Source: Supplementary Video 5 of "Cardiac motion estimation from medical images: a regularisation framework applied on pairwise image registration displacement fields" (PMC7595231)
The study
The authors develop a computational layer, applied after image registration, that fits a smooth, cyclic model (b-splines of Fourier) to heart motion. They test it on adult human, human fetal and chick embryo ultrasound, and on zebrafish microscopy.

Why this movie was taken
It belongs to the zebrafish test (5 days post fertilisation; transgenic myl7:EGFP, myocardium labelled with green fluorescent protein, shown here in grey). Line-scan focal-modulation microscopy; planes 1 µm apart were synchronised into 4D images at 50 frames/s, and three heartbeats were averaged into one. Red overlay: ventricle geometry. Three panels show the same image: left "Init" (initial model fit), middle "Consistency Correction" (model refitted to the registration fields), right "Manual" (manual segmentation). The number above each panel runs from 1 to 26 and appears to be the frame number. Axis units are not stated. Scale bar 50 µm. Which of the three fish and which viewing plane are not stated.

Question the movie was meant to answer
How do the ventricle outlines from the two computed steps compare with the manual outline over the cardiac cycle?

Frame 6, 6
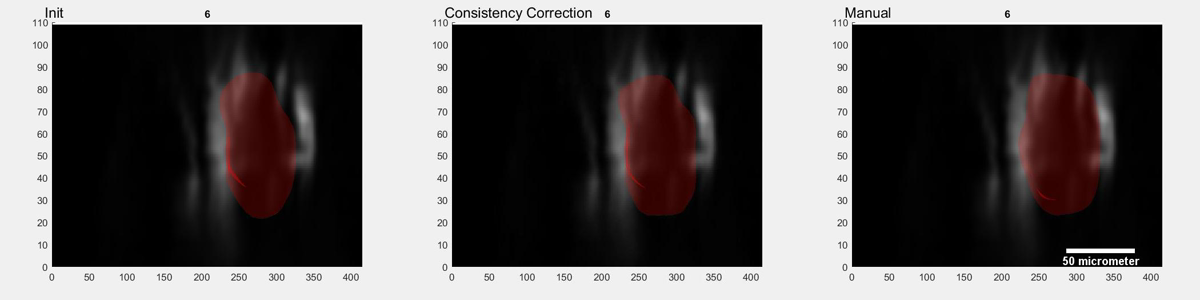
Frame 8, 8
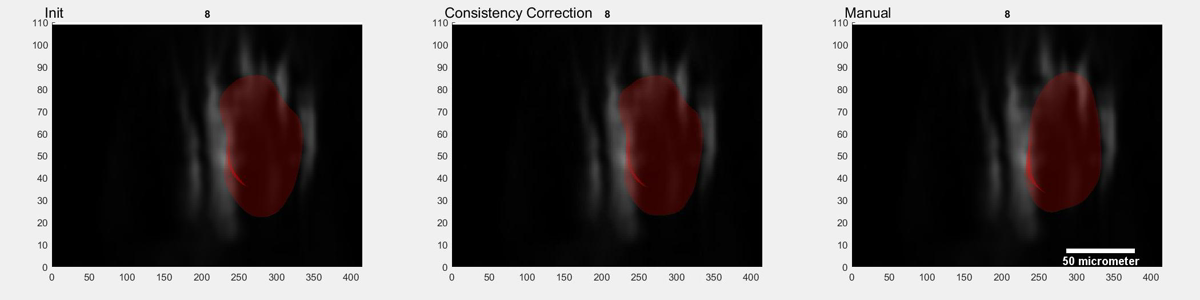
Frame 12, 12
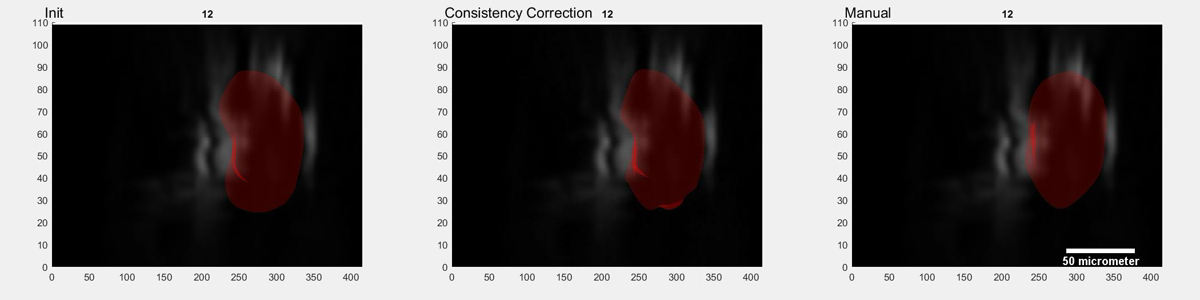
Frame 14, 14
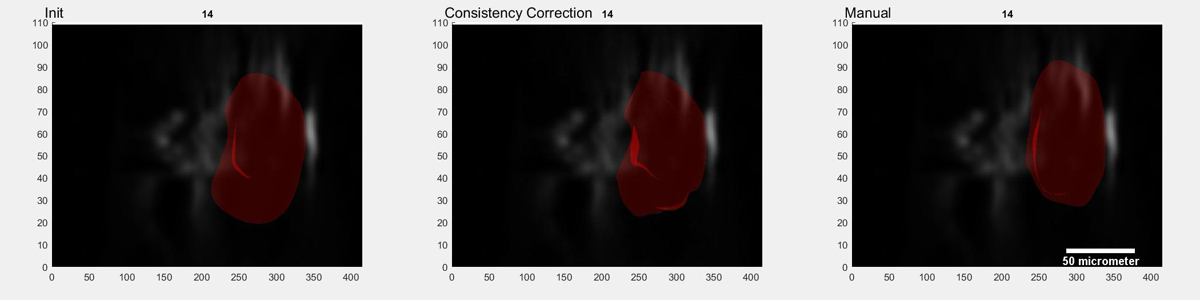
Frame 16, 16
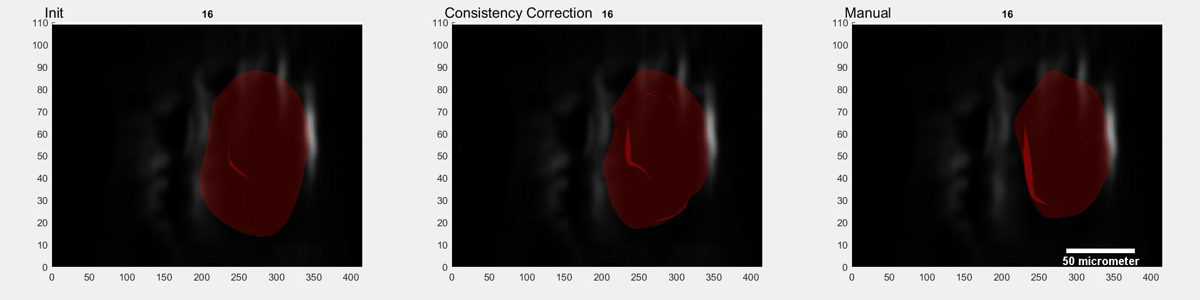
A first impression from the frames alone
The systolic spur and the diastolic dark gap lie at the same depth, suggesting one thin slab of planes runs late. Frames: at clocks 6-7 a spur of inner muscle lingers on the outer wall after muscle above and below it has thinned. At clocks 21-23 a dark notch appears at about the same depth, with bright inner muscle both above and below. A single step with all lower planes early does not by itself predict a notch bright on both sides; it would also need muscle above to return first. Inference: a few planes there may lag both neighbours, or the phase error may build up with depth and then reset. Muscle would then leave those planes late (spur) and return late (gap). The atrial-side wall is also lobed near this depth at clock 23. This refines the notes' two-frame-lead explanation.

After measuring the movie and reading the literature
A mistimed slab of planes fakes wall features
The short-lived spur and dark gap on this one fish heart's outer wall are most probably not anatomy but mainly a stitching error: in all 14 strips measured across the picture, atrium included, a thin slab of image layers plays about one frame later than the layers above and about three frames later than those below.

What could not be tested comes first. The raw planes are not available, the paper has no second depth section of a zebrafish heart, and the in-plane control movie is inconclusive. What follows concerns one fish and one movie.

In this depth section, inner muscle of the outer ventricular wall briefly forms a spur (frames 6-7) and later a dark notch (frames 21-22). With the red outline stripped off, both are plain. The spur peaks at z=47 and the notch bottoms at z=46; at frame 21 intensity runs 90, 18, 64 from below to above. One detail differs from the first reading: muscle above z~66 is still as bright as the spur.

I measured the timing of each row, about one plane, by cyclic cross-correlation. It is not flat above a single step. It climbs about three frames between z 36 and 47, slips back 0.8-1.0 frame by z 55-60, and climbs again. In 14 of 14 vertical strips across the picture, rows near z 46-50 are late: 0.49-1.27 frames behind the planes above, 2.19-3.63 behind those below. Bright muscle both returns late and leaves late there, as a time shift predicts and a fixed ridge does not.

The atrium carries the same curve as the outer wall (r 0.88; at most 0.48 when the curve is slid in depth), even in its part farthest from the ventricle (0.89), although the two brighten at different times. A one-step correction leaves both features; retiming every plane nearly removes them, but that is partly circular. The fairer test retimes the ventricle using the atrium alone: spur 0.32 to 0.17, notch 0.45 to 0.30, while depth-misplaced curves make both worse. Much therefore survives, through noise in the atrial estimate, real structure, or both.

One control went against me. Rows within a single optical plane (Video 4) should share no phase. Ventricle-only rows do not (r at most 0.31), but rows spanning both chambers do (up to 0.95). Shared row phase is thus not proof of mistiming by itself. The case rests on a small reversal recurring at one depth in every strip, with both edges late, and on the transfer test.

Seen: a slab that lags both neighbours. Inferred: that aligning each plane to its neighbour caused it. The paper neither reports nor plots this. The mechanism is known: a review states that adjacent-slice alignment accumulates systematic errors, and a zebrafish gating study met the same across time. The finding is an ordinary artefact, useful as a caution about this movie's depth view. Whether it affected the published errors was not tested.

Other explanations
One clean step, all lower planes early: about 2%. A step of about 3 frames near z 38-46 is real, but correcting it alone leaves spur 0.32 and gap 0.42 and adds an edge at z=41.
Monotone build-up without slip back: about 2%. From outer-wall phases it halves both features (0.16, 0.22); from atrial phases it does less than the full curve (0.24, 0.39 against 0.17, 0.30).
Real trabecula or bulge as main cause: about 2%. It would not delay the far atrium at the same depth; a smaller real contribution is not excluded, given what the atrial correction leaves.
Real delay or wave through depth, or shared anatomy giving shared row phase: about 2%. Video 4 shows shared row phase can arise without mistiming when rows span both chambers. Against here: the small reversal at z 47-55 recurs in every strip with both edges late. A smooth real delay could add to the overall tilt; that is not separable here.
Overlay, compression or display: under 1%; the features survive overlay removal.

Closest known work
Nearest: PMC4263077, opened, a review of optically gated heart imaging. It says aligning adjacent slices (Liebling et al. 2005) was open to accumulation of systematic errors over the volume, and that timing errors can break up continuous structures between slices. Same mechanism; what differs is only this worked example, a local reversal of phase producing a spur and a gap at one depth.
PMC6858381, opened: zebrafish optical gating; nearest-neighbour alignment alone gave unacceptable accumulation of errors, but across developmental time rather than depth.
PMC4776137, opened: zebrafish light-sheet synchronisation with relative then weighted absolute shifts, a related remedy.
PMC10283270, opened, and PMC9203006, opened: no accumulated timing error in the passages returned.
PMC6889516: search result only, not opened.
Left as new: no new biology and no new mechanism.

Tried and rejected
Single-step and monotone corrections and a linear correction (0.40, 0.61) did not remove the features. Video 4 as a clean negative control: withdrawn. The first run gave r 0.08, but the wider rerun gave -0.46 to 0.95 depending on rows. As a positive control the measured phase curve was injected into Video 4: ventricle-only detrended r rose to 0.36-0.69, so the method detects it there, but slope r stayed at 0.03-0.24, and in rows spanning both chambers injection changed little (0.79-0.90). Chick Video 7: cross-correlation quality 0.33, detrended r 0.45, slope r 0.17, phases wandering by many frames; unusable either way.

